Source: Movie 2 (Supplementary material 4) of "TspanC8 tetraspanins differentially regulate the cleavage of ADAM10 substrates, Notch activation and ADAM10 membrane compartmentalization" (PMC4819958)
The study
The authors stably express GFP-tagged tetraspanins that bind the membrane protease ADAM10 in U2OS-N1 cells (human osteosarcoma cells carrying human Notch1), and test protease function and its membrane environment.

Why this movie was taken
It is raw data for single-molecule tracking of ADAM10 in living cells expressing GFP-tagged Tspan5; companion movies show parental and Tspan15-expressing cells. Cells were incubated at 37 °C for 10 min with Atto647N-labelled Fab fragments of an anti-ADAM10 antibody, at a concentration low enough to detect single molecules. The bright spots report labelled ADAM10; the GFP signal is not the channel tracked. Single grey-scale panel, TIRF microscopy (100x/1.45 NA objective), one frame per 100 ms, 336 frames, about 34 s, played in real time. No scale bar or clock is visible in the supplied frames.

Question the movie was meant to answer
How do individual ADAM10 molecules behave at the surface of these cells over time?

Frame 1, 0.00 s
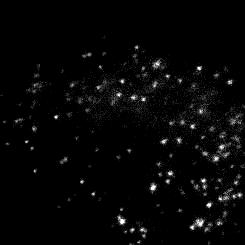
ADAM10 is a transmembrane metalloprotease that cuts the ectodomains of surface proteins, including ligand-activated Notch1, so where it sits and how it moves in the membrane affect which substrates it meets. From other work, TspanC8 tetraspanins such as Tspan5 bind ADAM10, help it leave the endoplasmic reticulum, and can link it to other membrane proteins in tetraspanin-based assemblies. Here a U2OS-N1 cell expresses GFP-Tspan5, and the experiment asks whether individual ADAM10 molecules diffuse freely, stay confined or switch between the two. Fab fragments have a single binding site, so they should not cross-link the protease, and they tag only a small fraction of it; the unlabelled majority and Tspan5 itself are unseen.

At the start, labelled ADAM10 is scattered over the membrane facing the coverslip as dozens of separate spots, denser in some regions than others. Many are compact and dim enough to be single molecules. A few larger, brighter ones probably hold several labelled molecules, in a membrane cluster or in an endocytic vesicle, since labelling at 37 °C permits uptake. Fainter, smeared signal could be ADAM10 moving during the exposure or lying deeper in the cell. One frame cannot show mobility; the following frames must.

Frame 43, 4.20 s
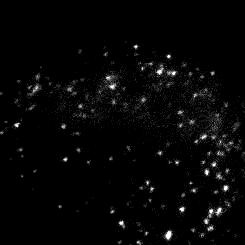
ADAM10 molecules at the ventral membrane do not share one behaviour: most wander, while a few hold still. Most spots have changed place or been replaced within 4 s, with no common direction, as expected for lateral diffusion in the membrane. By contrast, one spot in the sparse region keeps its position throughout. A nearby one is equally still until it disappears within one frame at 4.1 s, through bleaching, Fab loss or departure from the evanescent field. These still molecules are probably held by a membrane assembly, the cytoskeleton or adhesion to the coverslip.

Encounters look temporary. Two neighbours in the upper part of the cell draw together, stay side by side for more than a second, then only one spot remains there. A large bright patch near the lower edge resolves into two spots, so at least some bright signals are molecules passing close together, rather than the stable clusters or vesicles suggested earlier. Tspan5 could promote such contacts, but it is not seen here.

The total signal halves by 4.0 s, as bleaching of a sparse label would do, then starts to rise over the whole cell from 4.1 s, so spot number is not a simple count of surface ADAM10.

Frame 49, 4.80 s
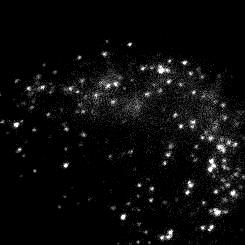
The labelled ADAM10 brightens together across the cell: between 4.1 and about 4.7 s about half as many spots again become detectable, the diffuse signal rises about threefold to fourfold, and several motionless molecules grow brighter without moving. A shared rise in molecules that stay put points to refocusing or stronger or deeper illumination, not to ADAM10 arriving; the companion cells show a similar step at other times. Some newly visible signal may therefore lie deeper or have been too dim before.

ADAM10 molecules keep meeting by lateral diffusion, and this near-continuous stretch shows the encounters form and break within tenths of a second. Toward the lower right of the cell, three separate molecules close in until nearly touching at 4.70 s, then one starts to pull away. In the crowded region above, a spot joins two neighbours, and the trio stays packed for the last few frames. Near the lower edge, one bright patch opens into about three spots. Random approach in a crowded membrane could explain this, but shared tetraspanin assemblies might prolong contacts; 0.6 s cannot separate the two.

The motionless ADAM10 in the sparse region remains in place, and several others barely move. One of the brightest spots holds nearly still, then vanishes within about 0.2 s. This suits bleaching of very few dyes, perhaps one, so brightness alone need not mean a cluster, although rapid departure remains possible.

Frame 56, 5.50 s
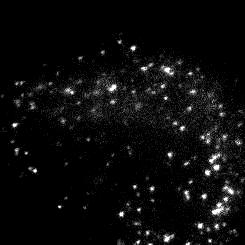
ADAM10 contacts differ in how long they last: some molecules separate within tenths of a second, while others travel as neighbours. In the upper cell, two molecules converge by 5.00 s and remain touching through 5.50 s, changing orientation as though circling each other. In the column of three in the lower right, the upper member stands apart and dims after 5.00 s but stays nearby, while the other two remain joined. The packed trio in the crowded region loosens instead; two of its apparent members nearly touch again at 5.40 s and part by 5.50 s. Contacts of about half a second suit partners sharing a tetraspanin assembly or a small membrane compartment, but chance re-encounter at this density could look similar, so binding is unproven.

The held population persists: two molecules in the sparse region and one in the lower middle keep their places throughout. Mobile ADAM10 passing near such molecules shows that immobility belongs to individual molecules, probably through local anchoring, and not to a generally stiff membrane.

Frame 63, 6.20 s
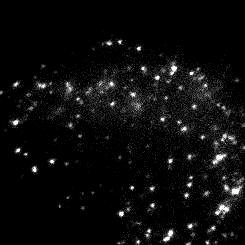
ADAM10 contacts loosen and re-form among the same neighbours, which argues against fixed complexes and fits a small shared region of membrane. In the column of three, the touching lower pair separates from 5.60 s: one member hardly moves, while the other drifts away and by 6.00 s sits beside the upper member, which never left. Close packing in the lower-right membrane also opens and tightens again. In the sparse region, a mobile molecule reaches the one held there since the start; they merge into one bright spot by 5.80 s and stay barely resolved to 6.20 s. Shared Tspan5 assemblies could prolong such contacts, but proximity alone does not show binding.

At the upper cell margin, a mobile ADAM10 wanders toward one that stays fixed, again placing both behaviours in the same membrane. A second long-held molecule in the sparse region dims without moving, probably losing dye emission or shifting in depth rather than escaping laterally. Nearby, another brightens almost in place by 6.00 s and stays, suggesting entry into the evanescent field, Fab binding or dye recovery.

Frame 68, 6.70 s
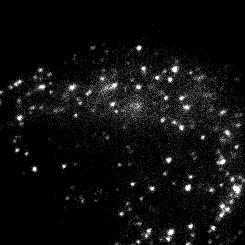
ADAM10 encounters again turn out to be brief and reversible. Right of the cell's centre, two molecules close up over about 0.2 s, are almost unresolved at 6.60 s, then stand apart at 6.70 s. Lower down, in the column of three, the lower two converge by 6.50 s and form one bright spot at 6.70 s, while the upper one hardly moves. Random collision could produce both; longer coincidence would be needed to suggest that a Tspan5 assembly holds them.

Held molecules persist in the sparse region and in the lower middle. At the upper margin, the mobile molecule and the fixed one it had approached are both lost from view by 6.50 s, while a brighter one farther along, which drifted there earlier, now keeps its place. A spot in the lower part dims between 6.40 and 6.50 s and then flickers nearly in place, through blinking, a change in depth or bleaching of one of at least two dyes. A bright molecule in the sparse region instead disappears within one frame, consistent with bleaching or Fab loss, though a fast jump cannot be excluded.

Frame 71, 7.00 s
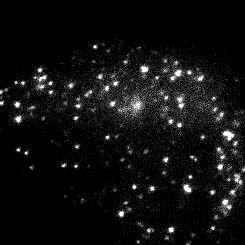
ADAM10 contacts again cover a range of lifetimes. In the lower-right membrane, three neighbours pack into one unresolved patch at 6.80 s, stay packed at 6.90 s, and have loosened to two clear spots by 7.00 s. The large bright signal just above them breaks up over the same period, while farther up that edge two molecules close in and form a larger patch at 7.00 s. By contrast, the lower pair of the column of three, fused at 6.70 s, separates enough to show two members yet stays touching. That contact of roughly half a second would suit a shared Tspan5 assembly, but confinement or crowding could also produce it.

The bright molecule at the upper margin fades in place to near background by 7.00 s, probably through bleaching or withdrawal from the evanescent field. In the sparse region, the spot formed when a mobile molecule joined a held one loses about two thirds of its light between 6.90 and 7.00 s, so one of the two, probably the held one, has bleached or lost its Fab after nearly 7 s in place. Another held molecule persists there. Diffuse signal in the upper middle peaks at 7.00 s with the brightness of the whole cell, suggesting a focus or illumination effect, not new ADAM10.

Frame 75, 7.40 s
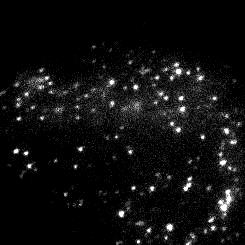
ADAM10 contacts here can outlast many collisions without being rigid. The lower pair of the column of three, close since 6.50 s, stays touching through 7.40 s, now nearly 1 s, while its axis swings round by 7.20 s. By 7.40 s it lies against the upper, nearly fixed member, forming a chain. A shared Tspan5 assembly or small membrane compartment probably prolongs such contact, though repeated re-encounter remains possible.

Elsewhere exchange is faster. The large bright signal on the right edge has split by 7.10 s, while lower on that edge several ADAM10 molecules crowd into an elongated patch by 7.40 s. Farther up, two molecules approach at 7.10 s and move apart again.

One molecule between that pair and the edge never leaves its place, nor do several in the lower middle, so local anchoring persists. In the sparse region, the survivor of the merged pair edges off the held place by 7.30 s, consistent with a mobile partner that had lingered beside an anchored one. In the crowded left region, part of a compact group gives way to diffuse signal, probably from faster motion or withdrawal deeper. At the upper margin, a different molecule from the one lost earlier, still clear at 7.10 s, dims in place by 7.20 s.

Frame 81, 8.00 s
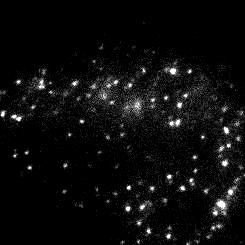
ADAM10 molecules swap partners here, so their contacts persist for a while but can break. In the column of three, the lower pair that had been touching for about 1 s separates by 7.60 s. The molecule that leaves swings toward the nearly fixed upper member and lies against it from 7.90 s, while the former partner stays close to its place. Weak, reversible association through a shared Tspan5 assembly would fit, but so would diffusion within one small membrane compartment.

Higher up, two other molecules close in by 7.70 s and are still side by side at 8.00 s. At the far left, an arriving molecule settles beside one that has held its place. On the right edge, the elongated crowd tightens into one large, bright signal by 7.60 s and remains compact, so this group lasts longer than a passing collision.

Held ADAM10 persists in the lower middle and sparse region. One of the brightest spots near the lower edge vanishes between 7.50 and 7.60 s, through bleaching, Fab loss or departure.

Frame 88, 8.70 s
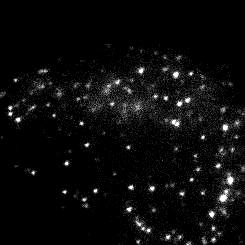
ADAM10 molecules keep trading partners, yet one contact now outlasts most others. At the far left, the settled pair opens by 8.50 s: one member stays put, while its partner moves off and meets a third molecule arriving from the side. By contrast, the pair in the upper cell that closed in at 7.70 s is still joined at 8.70 s, fusing and re-resolving with its axis turned. A shared Tspan5 assembly or small membrane domain would explain such flexible contact, without proving binding.

On the right edge, the bright group persists, though stretched at 8.40 s, and a second compact signal forms above it.

Mobility may also switch in single molecules. In the lower middle, a faint spot shifts until 8.20 s, then is bright and still from 8.40 to 8.60 s, suggesting temporary capture, unless a new molecule has appeared; it dims in place by 8.70 s. One held molecule in the sparse region vanishes between 8.40 and 8.50 s, probably by bleaching or Fab loss.

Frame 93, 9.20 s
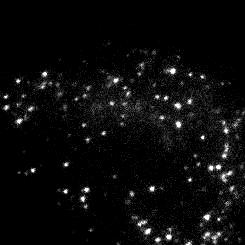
ADAM10 groups on the right edge prove transient. The bright lower signal, compact since 7.60 s apart from brief stretching, collapses to two weak spots between 8.80 and 8.90 s. The signal above it elongates from 8.90 s and opens into a branched chain by 9.20 s. These groups therefore look more like dynamic gatherings than stable clusters, although bleaching could explain part of the abrupt loss.

Smaller contacts persist longer. The pair in the upper cell stays together to 9.10 s, about 1.4 s in all, before appearing as one spot at 9.20 s, fused or minus its partner. Near the right edge, another two stay side by side from 8.80 s without merging.

In the lower sparse region, a mobile ADAM10 moves up to two held ones by 9.00 s, then stays beside them, possibly captured in a shared Tspan5 assembly or small membrane compartment. Other held molecules keep their places, while one in the lower right dims in place after 9.00 s, probably by bleaching or leaving the evanescent field.

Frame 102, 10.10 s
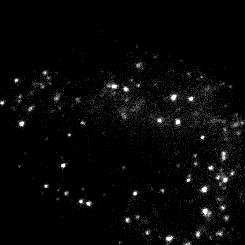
ADAM10 pairs turn out to be unequal. Of the two molecules side by side near the right edge since 8.80 s, one keeps its place to 10.10 s while its partner edges away and is gone by 9.80 s, ending a contact of about 0.8 s. This looks more like a mobile molecule lingering beside an anchored one than a complex moving together. The long-joined pair in the upper cell shows two members again at 9.40 s, then only one dimmer spot from 9.50 s: contact lasted about 1.7 s and ended when one partner vanished, perhaps by bleaching, not by visible separation. The branched chain on the right breaks into separate spots by 9.40 s, confirming a loose gathering.

In the lower sparse region, the trio lasts until 9.60 s, then loses its upper member by 9.80 s, leaving a pair.

Anchored molecules lose their light without moving. The one in the lower middle, fixed since the first seconds, drops about fivefold within one frame at 9.40 s, leaving a dim spot in the same place. One in the upper middle, nearly fixed from the start, vanishes between 10.00 and 10.10 s. Bleaching or Fab loss fits both better than release. Two at the upper margin also dim by 10.00 s. Another, in the lower right, brightens sharply at 10.10 s, suggesting entry into the evanescent field or convergence of two molecules.

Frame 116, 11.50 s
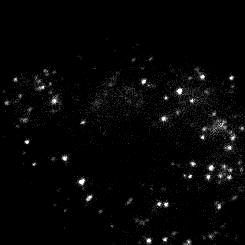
ADAM10 molecules can stop moving while in view. In the sparse region, one that has been travelling inward since about 9.8 s reaches a spot by 11.50 s and halts there, perhaps captured by an anchored assembly. Others only meet an anchored partner. In the upper right, a bright molecule touches a dimmer one at 10.30 s, then moves off by 10.80 s and slows from 11.00 s, while the dim one stays exactly in place to 11.50 s. Farther down, a molecule settles beside another fixed ADAM10 by 11.30 s and is still there at 11.50 s. Near the lower edge, a neighbour appears beside one that has not moved since 11.00 s. Fixed molecules in a shared Tspan5 assembly or small compartment might slow passers-by, though chance meetings would look alike.

The pair in the lower sparse region turns, tightens and merges by 11.30 s. A bright molecule appears farther up by 11.40 s while the elongated spot remains, so it is probably a newcomer; it sits where another was held until 4.1 s, which suggests a reusable anchoring site or recovery of a dark dye.

One held molecule at the upper margin that dimmed at 10.10 s is bright again at 10.20 s, so dimming in place need not be bleaching; it is finally lost by 11.40 s. Another, in the lower middle, vanishes by 10.80 s. Diffuse signal builds near the right edge, perhaps deeper or fast-moving ADAM10.

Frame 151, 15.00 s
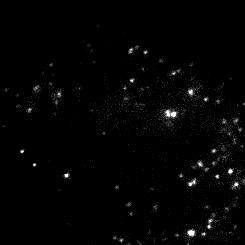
ADAM10 molecules can stay neighbours for seconds without being locked together. In the upper right, two bright molecules touch by about 11.8 s, stand apart at 12.70 and 13.20 s, touch again at 13.80 s, open by 14.10 s, close at 14.70 s and are joined at 15.00 s, always in the same small region. They could swap identity while unresolved, but both stay present throughout, so repeated re-encounter suggests a shared compartment or loose Tspan5 assembly better than one rigid complex.

In the lower sparse region, three molecules gather by 12.10 s. One of them, fixed since 11.4 s, vanishes within one frame at 12.9 s, probably by bleaching or Fab loss; the other two draw into a close pair by 13.20 s and have largely dispersed by 13.80 s. A chain along the lower-right margin likewise builds up to 13.20 s, then thins.

The sparse-region molecule that halted at 11.5 s holds its place throughout. Others end their stay: one near the right-edge crowd, in the same place since the first frame, is lost by 14.40 s after 14 s of firm anchoring, while one low in the cell outlasts its neighbour, dims in place at 13.20 s and then vanishes, probably by bleaching or Fab loss.

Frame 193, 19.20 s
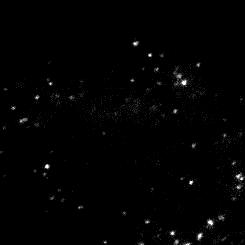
ADAM10 confinement is reversible. The sparse-region molecule that halted at 11.5 s stays within a tight spot until 15.80 s, then moves off its place at 15.90 s, wanders nearby and has crept well away by 19.20 s. It can be followed frame by frame without a gap from before it stopped, so this looks like one molecule held for about 4 s and then released from an anchor or Tspan5 assembly, which the movie cannot identify.

The bright upper-right pair also parts slowly: its members stay close until 16.40 s, are clearly apart by 17.10 s and farther apart at 18.50 s. One keeps to a small area; the other leaves, dims and is lost by 19.20 s. A weak assembly or leaky compartment that released one member would fit; a single lasting complex would not.

Other held molecules meet different ends. In the upper middle, one stays exactly in place for the whole 4.2 s. In the lower right, another also holds while its touching partner is gone by 16.40 s. In the sparse region, one vanishes between 16.40 and 17.10 s, probably by bleaching or Fab loss.

The crowded lower-right membrane has thinned, through dispersal, bleaching or both.

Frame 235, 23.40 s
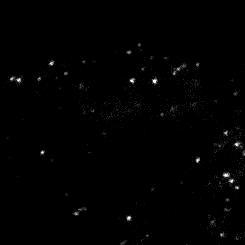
ADAM10 can stay confined for seconds and then be lost or released. In the upper middle, one molecule holds exactly in place for another 4.2 s, brightening by 21.30 s, perhaps through a shift in depth. In the lower middle, another only jitters within a small area, as expected for a membrane compartment or loose assembly rather than a rigid anchor. The survivor of the upper-right pair shifts outward and fades by 20.60 s. Three other stays end abruptly: a bright upper-right molecule between 21.30 and 21.40 s, a held one in the lower right between 21.40 and 21.50 s and one near the lower edge between 21.90 and 22.00 s. Each goes dark within one frame without moving first, so bleaching or Fab loss is likelier than escape.

At the upper margin, one bright spot resolves into two molecules from 21.70 s, which rejoin at 22.30–22.70 s and part by 23.40 s. Transient sharing of a Tspan5 assembly would fit, as would chance re-encounter.

The lower-right margin refills by 21.30–22.70 s, so its earlier thinning was not simply irreversible bleaching; labelled ADAM10 still enters this membrane.

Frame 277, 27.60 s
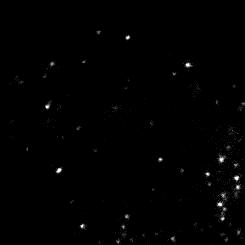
ADAM10 is again confined in the sparse region, though its arrival there is not seen as a slowing. A bright molecule appears at 24.00 s, beside a dim fixed one and close to where another bright molecule lingered until 23.10 s; a separate one farther out stays put until it is lost after 23.70 s. The bright molecule then wanders within a limited area to 27.60 s. A newcomer caught in a membrane compartment or Tspan5 assembly would fit, as would a dye recovering from a dark state. At the upper margin, another keeps to a small patch until 25.50 s, then creeps outward, the slow drift expected of loosened confinement.

Three dimmer molecules, at the upper left, upper right and right of the lower middle, hold exactly in place for the full 4.2 s, so firm anchoring is distinct from this loose confinement. The last is the dim remnant at the lower-middle site that has been occupied almost since the start. The jittering molecule in the lower middle also persists, dimming by 27.60 s. Two bright molecules in the upper middle, including the long-held one, are lost by 24.10 s through bleaching, Fab loss or escape.

In the upper right, two bright molecules neighbour at 26.90 s, but only one remains by 27.60 s. The right-margin groups keep reshuffling.

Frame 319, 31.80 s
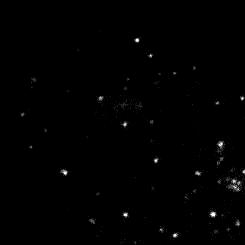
ADAM10 again shows graded confinement. The bright molecule in the sparse region is not stationary within its patch: it creeps to 30.40 s, then stalls, as expected if a loose Tspan5 assembly or small compartment itself drifts. The lower-middle molecule wanders in its small area, then barely moves from 30.40 s, suggesting tighter capture. At the upper margin, a newcomer arrives by 28.30 s and keeps to a small area, while its brighter neighbour keeps jittering. Dim molecules in the upper right and right of the lower middle still hold their places, the first for about 10 s and the second, with dropouts, for most of the record, so some anchoring is long-lived.

A held molecule at the left vanishes within one frame between 29.80 and 29.90 s, probably by bleaching or Fab loss. In the upper middle, a compact blurred signal brightens and fades within about 0.4 s around 28.30 s, as a labelled vesicle dipping into the evanescent field might; weaker haze returns there later.

On the right, two molecules touch at 30.40 s and appear as one spot afterward, fused or minus a partner. Above them, separate molecules crowd into a dense patch by 31.80 s, while farther up a signal that dispersed by 29.00 s reforms nearby, suggesting membrane that repeatedly gathers ADAM10.

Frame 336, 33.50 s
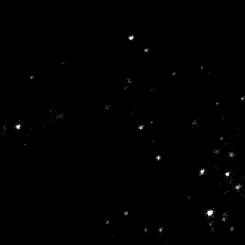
ADAM10 still shows free, loosely confined and anchored molecules as the record nears its end, and its gatherings remain reversible. The dense patch on the right resolves into two touching molecules by 32.10 s, which stand apart by 32.40 s. They differ: one has hardly moved since before the patch formed, while the other drifts farther off until 33.00 s and then stays put. A mobile molecule meeting an anchored one, perhaps in a Tspan5 assembly, fits better than a stable cluster. The group above disperses by 32.40 s, leaving a dim, nearly stationary molecule.

Confinement also loosens. In the upper middle, a molecule that crept within a small area until 32.90 s shifts by 33.20 s and ends beside a fixed, dimmer one, suggesting escape. The two at the upper margin both drift slightly, so the newcomer there is loosely confined. The lower-middle molecule stays tightly held, though dimmer by 33.50 s, while dim upper-right molecules keep their places.

The sparse-region ADAM10, confined since 24.0 s, goes dark within one frame between 32.20 and 32.30 s without moving first, so bleaching or Fab loss is likelier than escape. Another appears at the far left by 33.10 s and lingers.

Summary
ADAM10 is a membrane protease whose substrate encounters depend partly on where it sits and how it moves. Tspan5 is known from other work to bind it and link it to membrane assemblies. In this GFP-Tspan5 cell, sparsely labelled ADAM10 began as many separate spots on the ventral membrane (0.00 s). By 4.20 s most had wandered or been replaced, while a few held still. From 4.1 s the whole cell brightened, moving and fixed spots alike, peaking at 7.0 s; this is probably refocusing or a change in illumination, since the companion cells show similar steps. From 4.8 to 10 s, molecules met, separated and swapped partners, some contacts lasting tenths of a second and others over 1 s; one upper pair stayed joined from 7.7 to about 9.4 s. Right-edge groups formed and dispersed by 9.4 s, and the lower-right margin thinned by 19.2 s and refilled by 22 s. Several places stayed occupied for 10 s or more, one in the lower middle for most of the record. Far fewer spots remained at 33.50 s, probably mainly through bleaching, with Fab loss or uptake possible. This decline therefore does not show that ADAM10 itself left the membrane.

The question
Partly answered. Individual ADAM10 molecules behave heterogeneously: many diffuse laterally, some wander within small areas and some stay anchored, all in the same membrane. Of those that could be followed for 1 s, roughly a fifth hardly moved, probably an overestimate because slow molecules are easiest to follow. Switching is best shown by one sparse-region molecule, followed without a gap: it travelled until 11.5 s, stayed put until 15.8 s, then wandered again. Many held molecules instead went dark in place within one frame, as bleaching or Fab loss would do, and at least one recovered, so loss of a spot is not release. Contacts are mostly reversible, but proximity does not prove binding. Diffusion rates need a length scale and full trajectories. Tspan5's contribution cannot be judged here, because its signal is not shown and parental and Tspan15 cells are absent.

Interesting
First, the right margin repeatedly gathers ADAM10 (7.6–9.2, 13.2, 21.3–22.7 and 31.8 s), and after 20 s it gained spots while the whole cell lost them. It could be a membrane zone that slows or traps the protease, or simply have more membrane close to the coverslip. Confidence in recurrence is moderate, in trapping low. Normalising trajectories to a membrane dye and imaging GFP-Tspan5 would test this.

Second, confinement is reversible. Besides the captured and released molecule, neighbours in the upper right touched and parted repeatedly from about 11.8 to 16.4 s, then separated. A leaky compartment or weak shared assembly could explain both. Confidence is moderate to high for the single molecule, low to moderate for the pair, whose members could swap identity while unresolved. Two-colour Fab tracking, compared with simulated random encounters and a Tspan5-binding-deficient ADAM10, would help.

Third, diffuse signal in the upper middle accompanies the discrete spots. It is strongest from about 4.5 to 10 s, with the general brightening, is nearly gone after 20 s, and flares briefly as a compact blur at 28.0–28.4 s. It could be internalised ADAM10, fast molecules or out-of-focus fluorescence, the last being likely for the early haze. Confidence in its presence is high, in its origin low. Cold labelling, acid stripping of surface Fab and endosomal markers could distinguish these.

